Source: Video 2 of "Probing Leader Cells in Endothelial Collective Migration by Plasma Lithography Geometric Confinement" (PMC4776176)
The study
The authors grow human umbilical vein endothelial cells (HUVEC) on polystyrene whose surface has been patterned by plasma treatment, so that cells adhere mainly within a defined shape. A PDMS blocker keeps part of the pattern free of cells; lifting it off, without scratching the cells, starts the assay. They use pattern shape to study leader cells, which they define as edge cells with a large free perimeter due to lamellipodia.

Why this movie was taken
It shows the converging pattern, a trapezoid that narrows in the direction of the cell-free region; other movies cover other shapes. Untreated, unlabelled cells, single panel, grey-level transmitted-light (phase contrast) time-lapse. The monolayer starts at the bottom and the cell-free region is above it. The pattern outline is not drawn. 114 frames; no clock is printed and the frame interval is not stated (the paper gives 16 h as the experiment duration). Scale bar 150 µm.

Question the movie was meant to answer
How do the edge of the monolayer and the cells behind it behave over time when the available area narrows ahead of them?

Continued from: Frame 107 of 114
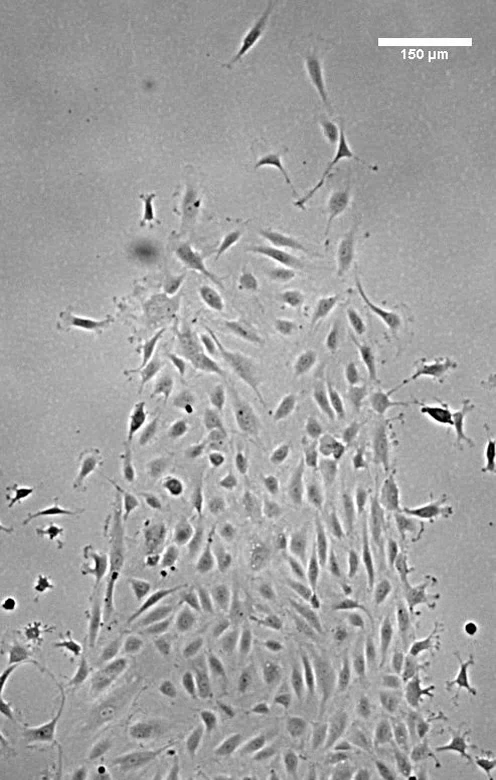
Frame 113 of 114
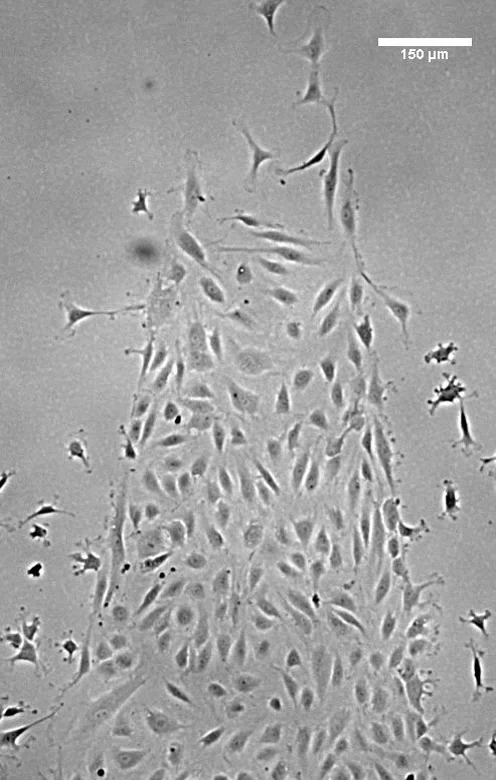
Division adds cells behind the front while one shoulder stretches ahead in a file. Both rounded followers flagged last time were in mitosis: one near the flank margin and one a few cells inside each split, and their daughters flattened among neighbours within a frame or two.

The file's front cell gains about 65 µm and the isolated spindle ahead about 35 µm; their ends meet early on and stay linked by a narrow strand, though whether junctions form is unclear. The long-tailed cell behind releases its anchored rear and swings it toward the midline. Its body slips back slightly and curves, while its front process stays with the cell ahead. The next two gain about 35 and 65 µm, narrowing into long spindles that draw up beside it. The cell that left the file releases its tail and extends a new front. The other shoulder gains about 25 µm. The middle scarcely advances as another cell turns sideways to join its row, consistent with traction along the border.

At the flanks, the arm to an outlier is withdrawn and a reaching cell breaks away, while an opposite outlier stretches a process to the margin. Outside adhesion still seems too weak to widen the sheet.

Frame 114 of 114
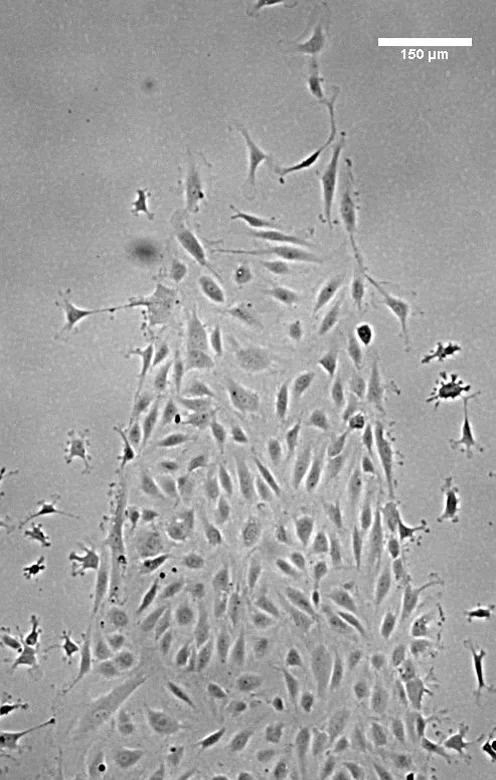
The movie ends with the sheet still moving and still turning over cells. In this single step the file's front cell and the two spindles farther back gain only about 10 to 15 µm, while the front cell stays linked or nearly linked to the isolated spindle ahead and the curved cell between them hardly moves. The middle row barely advances, so its sideways stretch persists.

Behind the file, a cell near the margin that had begun to contract condenses into a smooth, dense round body, probably entering mitosis as its cortex stiffens and adhesions are released. A deeper cell also draws up into a granular ball; mitotic rounding or a blebbing contraction would both fit, and no later frame can decide.

On the opposite flank, a flat margin cell pulls in to a compact, ragged outline where the outlier's process meets it, consistent with adhesion failing near the pattern edge.

Over the whole movie, the narrowing sheet has advanced through changing leaders, often outrunning followers, while followers migrate, spread and divide behind them. Without a wider pattern beside it, how much the narrowing itself causes this remains open.

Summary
Endothelial cells re-cover open surface by polarising actin-rich lamellipodia toward it, gripping through integrins and probably pulling neighbours through junctions. Assuming the movie spans the stated 16 h, one frame is about 8.5 min. At frame 1 the sheet is dense, with many front cells parallel to the border. By frame 14 (about 2 h) both shoulders lead, a notch lags between them, and two followers have already divided. Through frames 29–52 (4–7 h), followers flatten, cells divide at the front and deeper, and the notch begins closing from behind. From frames 56–90 (8–13 h), leaders stall, turn, detach and are replaced, and the front levels; no clear division is seen in this stretch. From frames 95–114 (13–16 h), a file of mostly spindle-shaped cells runs ahead along one shoulder, while middle cells lie sideways and gain little. Overall, the front advances roughly 500–700 µm, and cells behind it end more widely spaced. Along the flanks, cells repeatedly reach out, then retract or detach, so the margins stay confined.

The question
The movie answers this partly. As the area narrows, the edge keeps advancing but its parts diverge. The middle gains about 5 µm per frame up to frame 90, then only 2 to 3; one shoulder slows slightly (about 6 to 5 µm per frame between the halves of the movie), while the shoulder with the file goes from about 6 to 7. Shoulder cells lead, lose their fronts or contacts, and hand over (frames 14, 61, 85, 101); finally a file outruns the middle (frames 101–114). Followers move up, spread, divide and often close gaps (frames 52, 75, 95, 113); several deeper ones align with the advance by frame 80, while cells nearer the front often lie sideways. Flank protrusions mostly fail, consistent with narrowing limiting productive free perimeter. In the study's other movies, a sheet with parallel flanks also sends cells ahead at one shoulder, and one with widening flanks also has sideways and detached cells at its front, so these behaviours do not require narrowing. With one movie per shape, unstated frame intervals and no force or junction markers, whether narrowing strengthens them cannot be decided here.

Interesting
First, sideways-stretched cells form a row in the middle of the front, where advance slows to about half (frames 95–114). They may carry tension along the border, braking it. The orientation and slowing are clear; the tension is a guess. Traction microscopy, or laser-cutting the row and measuring recoil and advance, would test it.

Second, cells beyond the flanks repeatedly round up and re-extend spikes without dividing (frames 41–95). They are probably alive, with adhesions that form but do not mature. I am fairly sure of the cycling, less of the cause. Paxillin imaging and graded fibronectin coating would test it.

Third, the late file runs along one shoulder and meets isolated cells ahead: a first contact is lost after frame 101, but from about frame 108 its front cell and an isolated spindle move outward linked end to end. The margin may guide the file, or the isolated cells may attract it; chance is equally possible. The contact is fairly clear, its cause is not. Repeated patterns with isolated cells removed or placed elsewhere, plus VE-cadherin imaging of contacts, would separate these.

